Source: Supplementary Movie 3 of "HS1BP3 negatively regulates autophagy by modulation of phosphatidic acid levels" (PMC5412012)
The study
The authors work in human cell lines and zebrafish, and ask whether and how HS1BP3, a protein with a lipid-binding PX domain, affects autophagosome formation, and which membranes it is found on.

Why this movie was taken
It is part of the localization work. Live HEK293A cells were transiently transfected with GFP-HS1BP3 (green) and mCherry-LC3B (red; LC3 marks autophagosomes), then starved for 1 h in EBSS containing transferrin-Alexa Fluor 647 (grey; taken up by cells and used here as a recycling endosome marker). Layout: transferrin top left, LC3B top middle, HS1BP3 top right, merge bottom left; the remaining area is empty. Red arrows were added by the authors to mark structures of interest. Single-plane confocal, 63x objective, one image every 7.5 s, 52 frames, played at 12 frames per second. No clock or scale bar is visible in the frames seen. The last frame is mostly black, with image only in a strip at the top of each panel, apparently an incomplete scan.

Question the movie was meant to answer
Where are HS1BP3, LC3B and transferrin relative to one another in starved cells, and how do the structures carrying them behave over time?

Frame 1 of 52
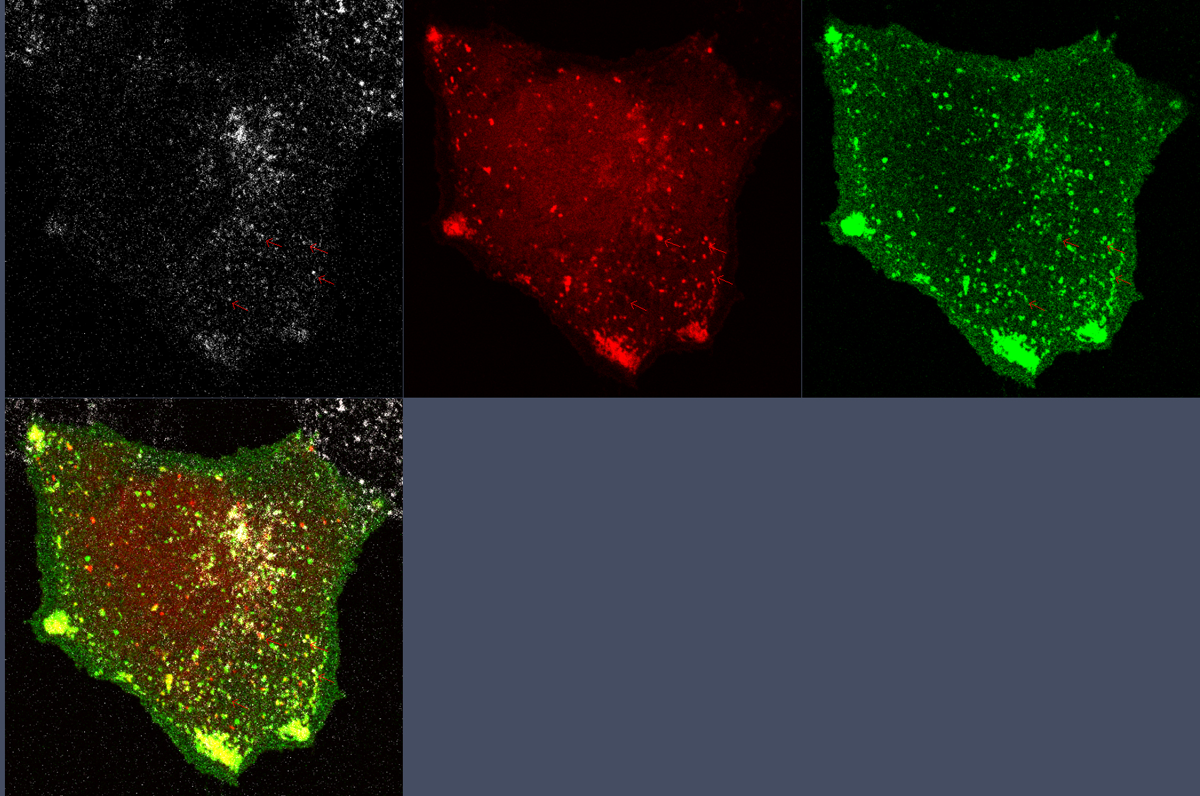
This HEK293A cell, starved for an hour, should be building autophagosomes. In starved cells generally, falling mTORC1 activity releases the ULK1 and PI3-kinase complexes, and LC3 is lipidated onto growing membranes. Recycling endosomes, which return transferrin and its receptor to the surface, can act as a platform for this (PMC5896254). HS1BP3 could join either compartment through its lipid-binding PX domain, and the movie tests which structures share it and whether they travel together.

LC3B is already on many scattered puncta, consistent with autophagosomes, over a diffuse pool that fills the probable nucleus. HS1BP3 is partly cytosolic, reaches the thin cell margin, and sits on numerous vesicles. Many carry both proteins, while others carry mainly one, so the two populations overlap only partly. Transferrin concentrates beside the nucleus, probably in the pericentriolar recycling compartment, where HS1BP3 puncta also gather. Each arrow marks a small peripheral transferrin spot; at three of them LC3B and HS1BP3 lie within about a punctum's width, and at the fourth a vesicle carrying both lies beside it. Large HS1BP3- and LC3B-rich clusters fill several cell corners, with faint transferrin in some, suggesting packed vesicles, though overexpression could promote aggregation. The visible parts of neighbours lacking both fusion proteins hold brighter transferrin spots than this cell's periphery; whether expression reduces uptake cannot be judged from one cell. A single frame shows coincidence within optical resolution, not shared membrane.

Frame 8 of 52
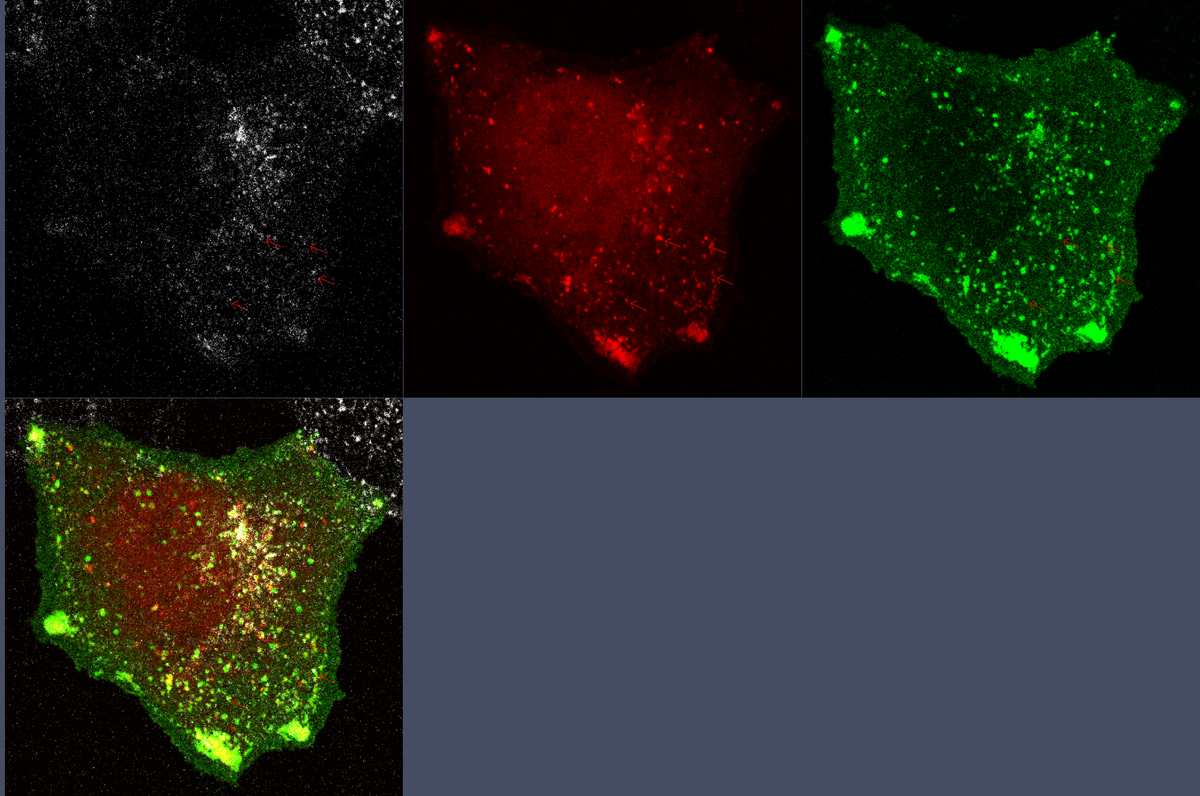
Over about 52 s the cell's vesicles stay almost where they were. The HS1BP3- and LC3B-rich corner clusters stay put, and transferrin stays gathered beside the nucleus with HS1BP3 puncta among it. The bright HS1BP3 and LC3B puncta in the cytoplasm between also keep their places, jittering by well under a punctum's width. Most small carriers here are therefore probably tethered, docked or held in crowded cytoplasm; long microtubule-based runs are not seen, although a carrier crossing quickly between images could be missed.

The transferrin spot at the arrow nearest the cell's side margin is dimmer but still in place, with LC3B and HS1BP3 beside it. At the lowest arrow, HS1BP3 forms a short thread that leads toward the nucleus from a small bulb carrying LC3B and transferrin, possibly a tubule with an autophagic structure at its end. At the tip of one cell corner, HS1BP3 and LC3B share a brighter, more compact spot, but its origin is unresolved.

HS1BP3 looks more clearly excluded from the nucleus, and diffuse LC3B is weaker in the surrounding cytoplasm while nuclear LC3B holds steady. Slow focus drift explains this better than bleaching, so neither shows new recruitment. No autophagosome can be followed forming, and co-transport remains unproven.

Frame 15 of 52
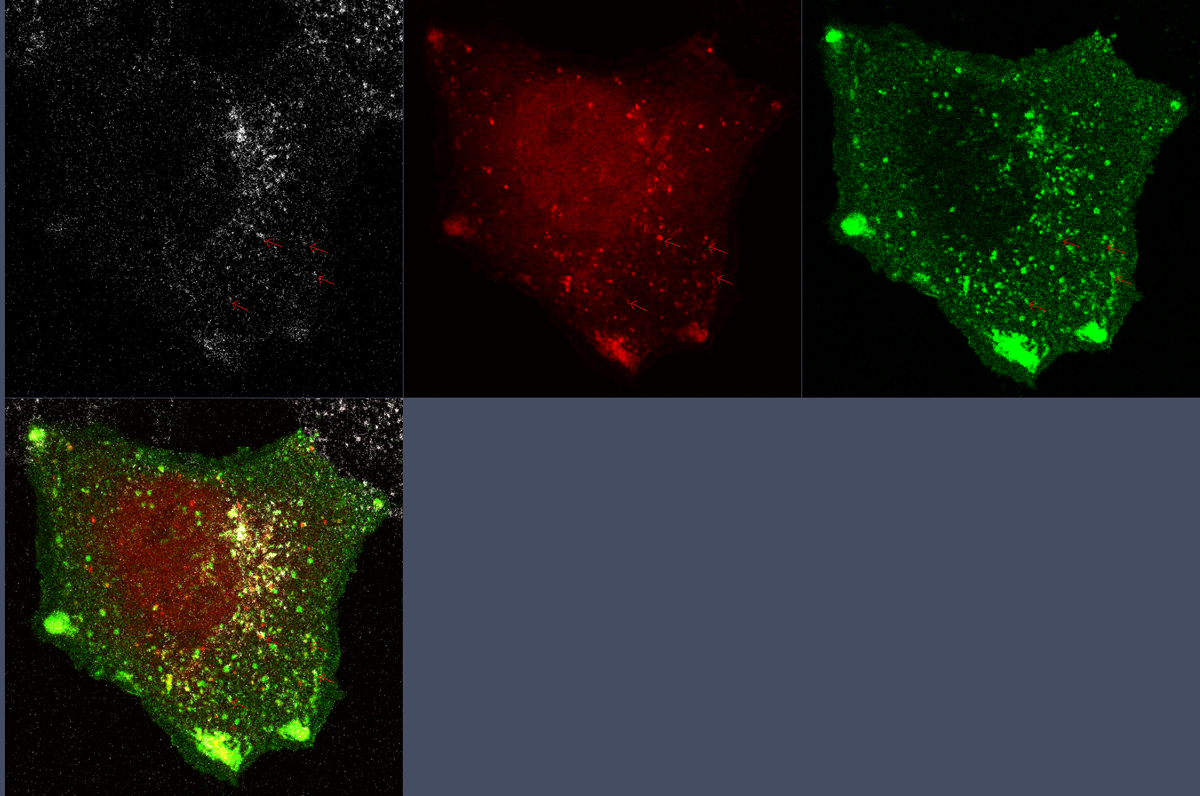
The starved cell holds a near-steady arrangement for another 52 s or so, with almost no vesicle displacement and no visible burst of autophagosome formation. HS1BP3 puncta keep their individual places among the transferrin-bearing membranes beside the nucleus, and the two signals remain together there. This sustained overlap rules out chance crossings of passing vesicles and favours a lasting association with the recycling compartment, although separate vesicles parked this closely would look the same.

The same stillness holds elsewhere: HS1BP3 puncta over the nuclear region, LC3B puncta in the cytoplasm and an elongated structure carrying both proteins all stay near their starting positions. The small carriers appear as tethered or confined as the corner clusters. The transferrin spots at the arrows persist too, now fainter.

Diffuse LC3B persists in the nucleus. In COS-7 and HeLa cells this pool also stays enriched there, with starvation changing the nucleus-to-cytoplasm ratio only modestly (PMC2843706), and no export is evident here. LC3B and HS1BP3 dim gradually across much of the cytoplasm while nuclear LC3B falls only slightly, as focus drift with a little bleaching would produce, so this is not evidence of autophagosome turnover.

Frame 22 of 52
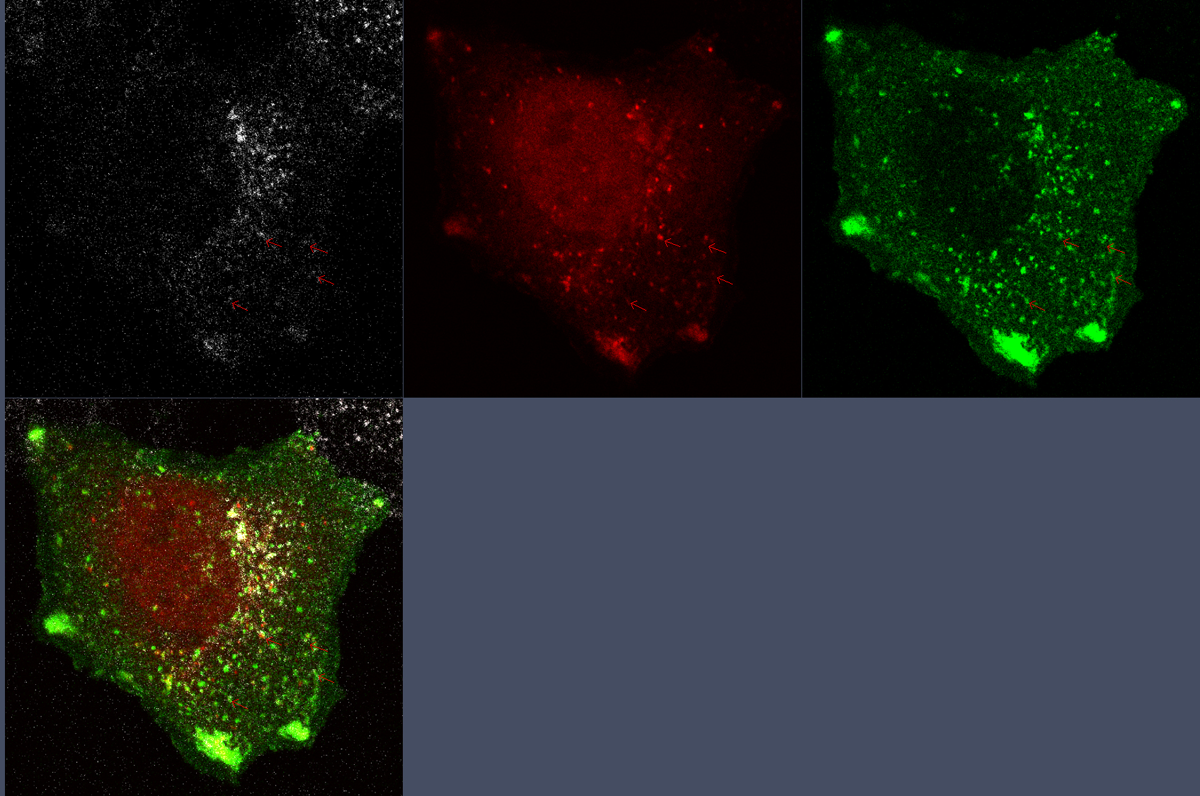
The starved cell stays in a steady state, its vesicles holding their places rather than forming a visible wave of new autophagosomes. Beside the nucleus, transferrin and HS1BP3 remain interspersed and nearly every bright punctum can be found again where it was, so their association has now lasted about 2.5 min. HS1BP3 is probably on stationary recycling membranes, but separate, crowded vesicles remain possible.

LC3B puncta persist at the edge of this region, including a short row by the arrow nearest the nucleus, where a transferrin spot and weaker HS1BP3 remain within about a punctum's width of the brightest one. Such a site could be an autophagosome contacting or receiving membrane from a recycling endosome; contact, fusion and mere proximity look the same here. At the lowest arrow the HS1BP3 thread still leads toward the nucleus from its bulb.

The elongated HS1BP3- and LC3B-positive structure stays in place and keeps its HS1BP3 while its LC3B weakens. LC3B weakens similarly across the surrounding cytoplasm, so focus drift and bleaching can explain this without protein loss. The corner clusters remain fixed. Nuclear LC3B stands out more mainly because the surrounding cytoplasm dims, which does not indicate import.

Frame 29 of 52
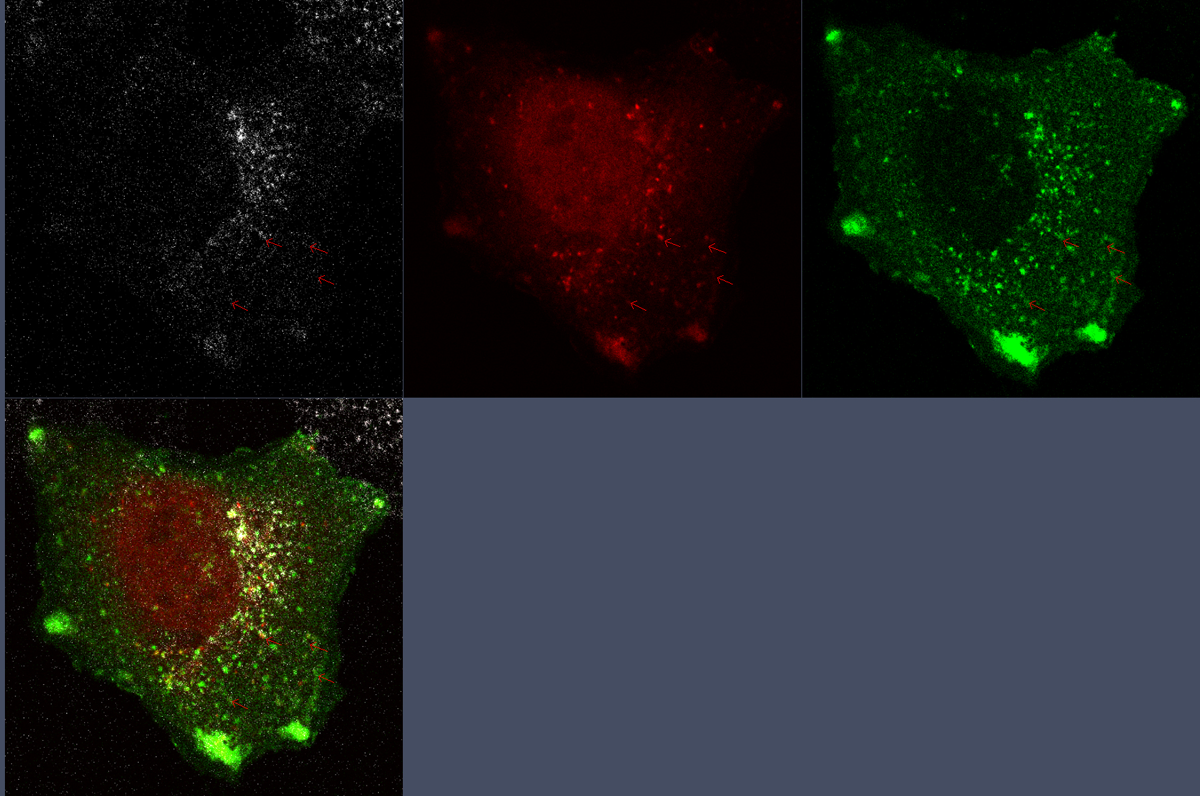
The starved cell keeps recycling membranes and autophagic structures in the same places, with no visible burst of autophagosome formation. Transferrin still gathers beside the nucleus among HS1BP3 puncta that have hardly moved, extending their association to about 3.5 min. The band of transferrin running from this cluster along the nuclear edge stands out more clearly, mainly because signal over the nucleus and in the neighbouring cytoplasm has faded. HS1BP3 follows the same edge. The band may be a string of recycling carriers or tubules lying along the nucleus, but the signal is too noisy to show direction or continuity.

The LC3B row by the arrow nearest the nucleus persists with its transferrin spot, so these structures are probably tethered or confined there. Peripheral HS1BP3 puncta become fainter, and the thread at the lowest arrow is fading, while the corner clusters stay in place. HS1BP3 could be leaving vesicles, but focus drift with some bleaching is more likely, since almost every bright punctum can still be found, the loss is gradual and widespread, and peripheral LC3B dims faster than nuclear LC3B. Transferrin at the three outer arrows is now close to background, so whether all three markers stay together can be judged only at the innermost arrow.

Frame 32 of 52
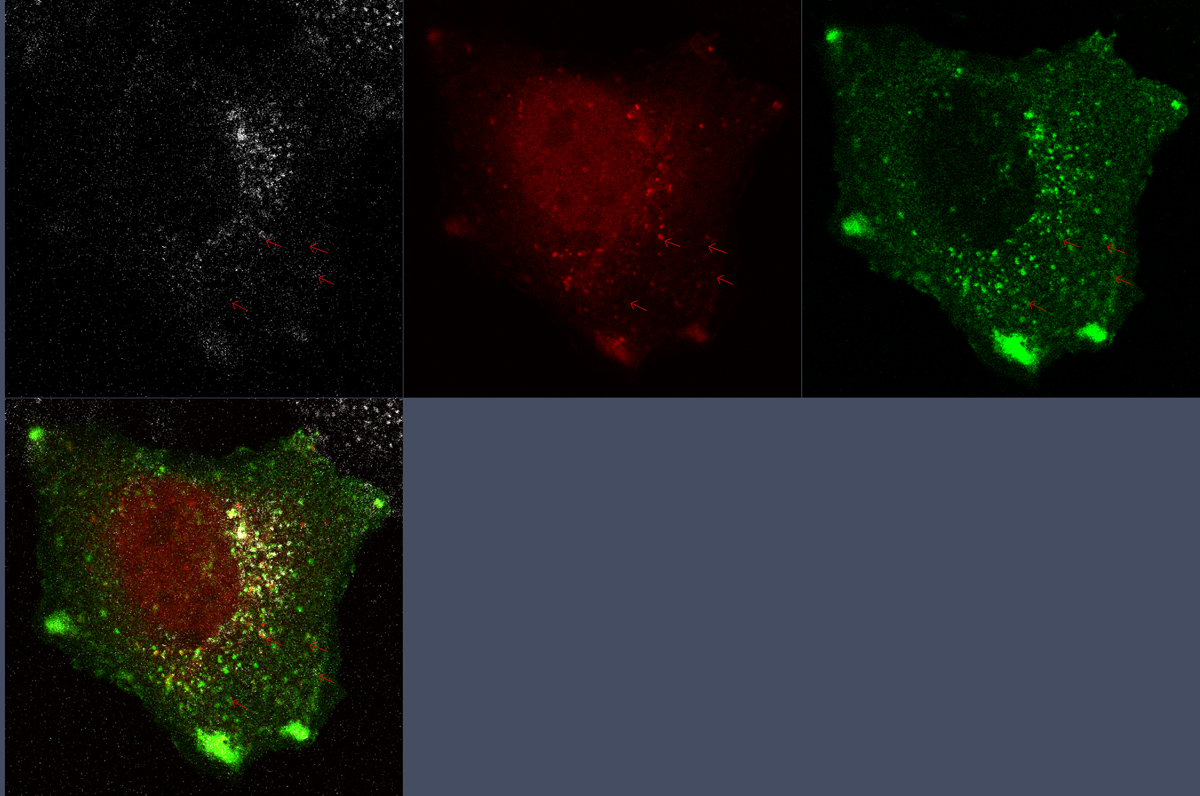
The cell's membrane traffic changes little over these 22 s or so, and no new autophagosome can be followed forming. The brightest transferrin- and HS1BP3-positive structures at the nuclear edge hold their place from one image to the next, and so do the smaller HS1BP3 puncta around them. The whole recycling compartment therefore appears stationary in this cell, probably anchored near the centrosome, with no visibly more mobile population at its edge.

The faint transferrin band along the nucleus persists, so it is unlikely to be a passing carrier or noise, although its continuity remains unresolved. LC3B puncta along the nuclear border and by the arrow nearest the nucleus also stay nearly still, and a transferrin spot remains at that arrow. These autophagic structures are probably confined next to recycling membranes; persistent proximity is compatible with membrane contact or supply but shows neither. The corner clusters remain fixed but keep dimming as the focal plane drifts, and transferrin at the outer arrows is still too weak to follow.

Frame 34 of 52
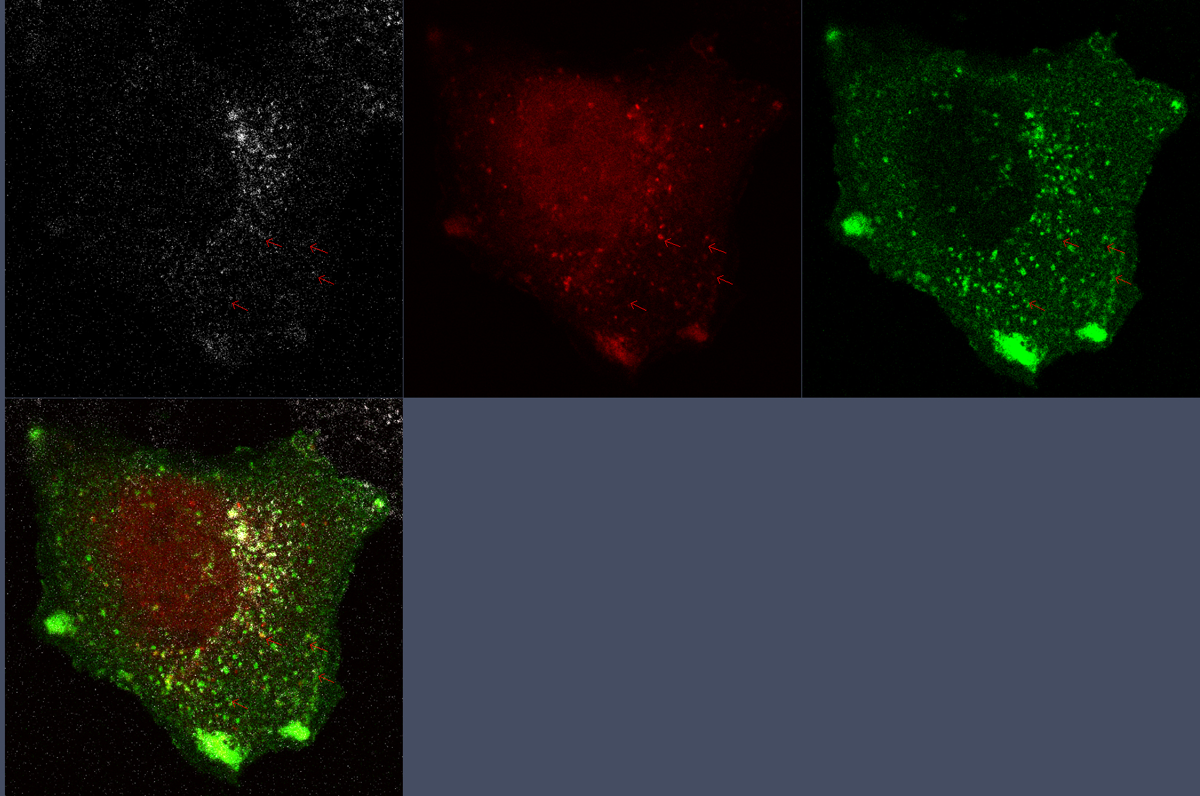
The cell probably has not changed its autophagy in these 15 s; the optical section has jumped and now samples another layer of its vesicles. In the first image, peripheral HS1BP3 and LC3B dim sharply while the nucleus stays bright, as if the plane rose further. In the next, HS1BP3 puncta return across the periphery and over the nucleus, LC3B puncta strengthen in the lower cytoplasm, and the lower corner clusters recover. The uppermost corner, scanned first, has not yet recovered, so the refocusing happened during this scan. Meanwhile nuclear LC3B weakens and the nuclear edge blurs. Simultaneous new recruitment and nuclear export are much less likely than a focus change, probably toward the thin adherent side of the cell, where vesicles can lie beneath the nucleus.

Because bleaching cannot reverse, the peripheral HS1BP3 fading noted earlier was at least partly focus drift rather than protein loss. The puncta return at their old positions, so the vesicles stayed in place while out of focus. Transferrin and HS1BP3 still coincide in the brightest juxtanuclear structures, suggesting that this shared compartment extends through some depth, and the transferrin band along the nucleus is still there.

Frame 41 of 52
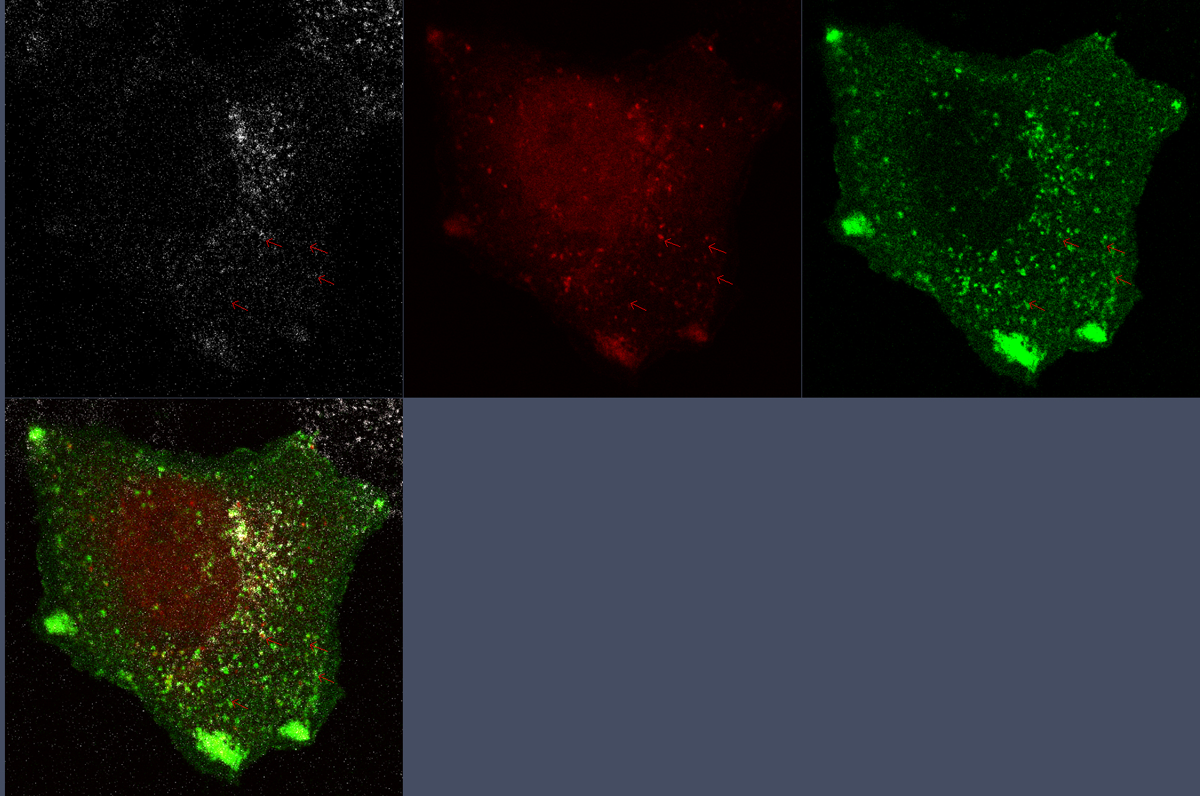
The starved cell keeps its vesicles in the same places for another 52 s or so, and no new autophagosome can be followed forming. The refocusing finishes within about 15 s, when the upper corner clusters regain HS1BP3 and LC3B; afterwards the plane begins to creep upward again. Nuclear LC3B dims through this, from focus and bleaching, and neither recruitment at the corners nor nuclear export is needed to explain it.

Beside the nucleus, transferrin and HS1BP3 stay together, and individual puncta keep their positions. Their association has now lasted about 5 min and survived the focus change, so chance overlap of passing vesicles is very unlikely. Transferrin spots reappear at two outer arrows, again next to vesicles carrying LC3B and HS1BP3, so these spots had left focus rather than departed. LC3B puncta by the arrow nearest the nucleus persist.

At the lowest arrow, the HS1BP3 thread looks different. The bulb is in place, but its arm now points away from the nucleus, toward the cell margin. This could be a tubule bending or being pulled, though another arm lying in the new plane would look similar. The large corner clusters remain fixed.

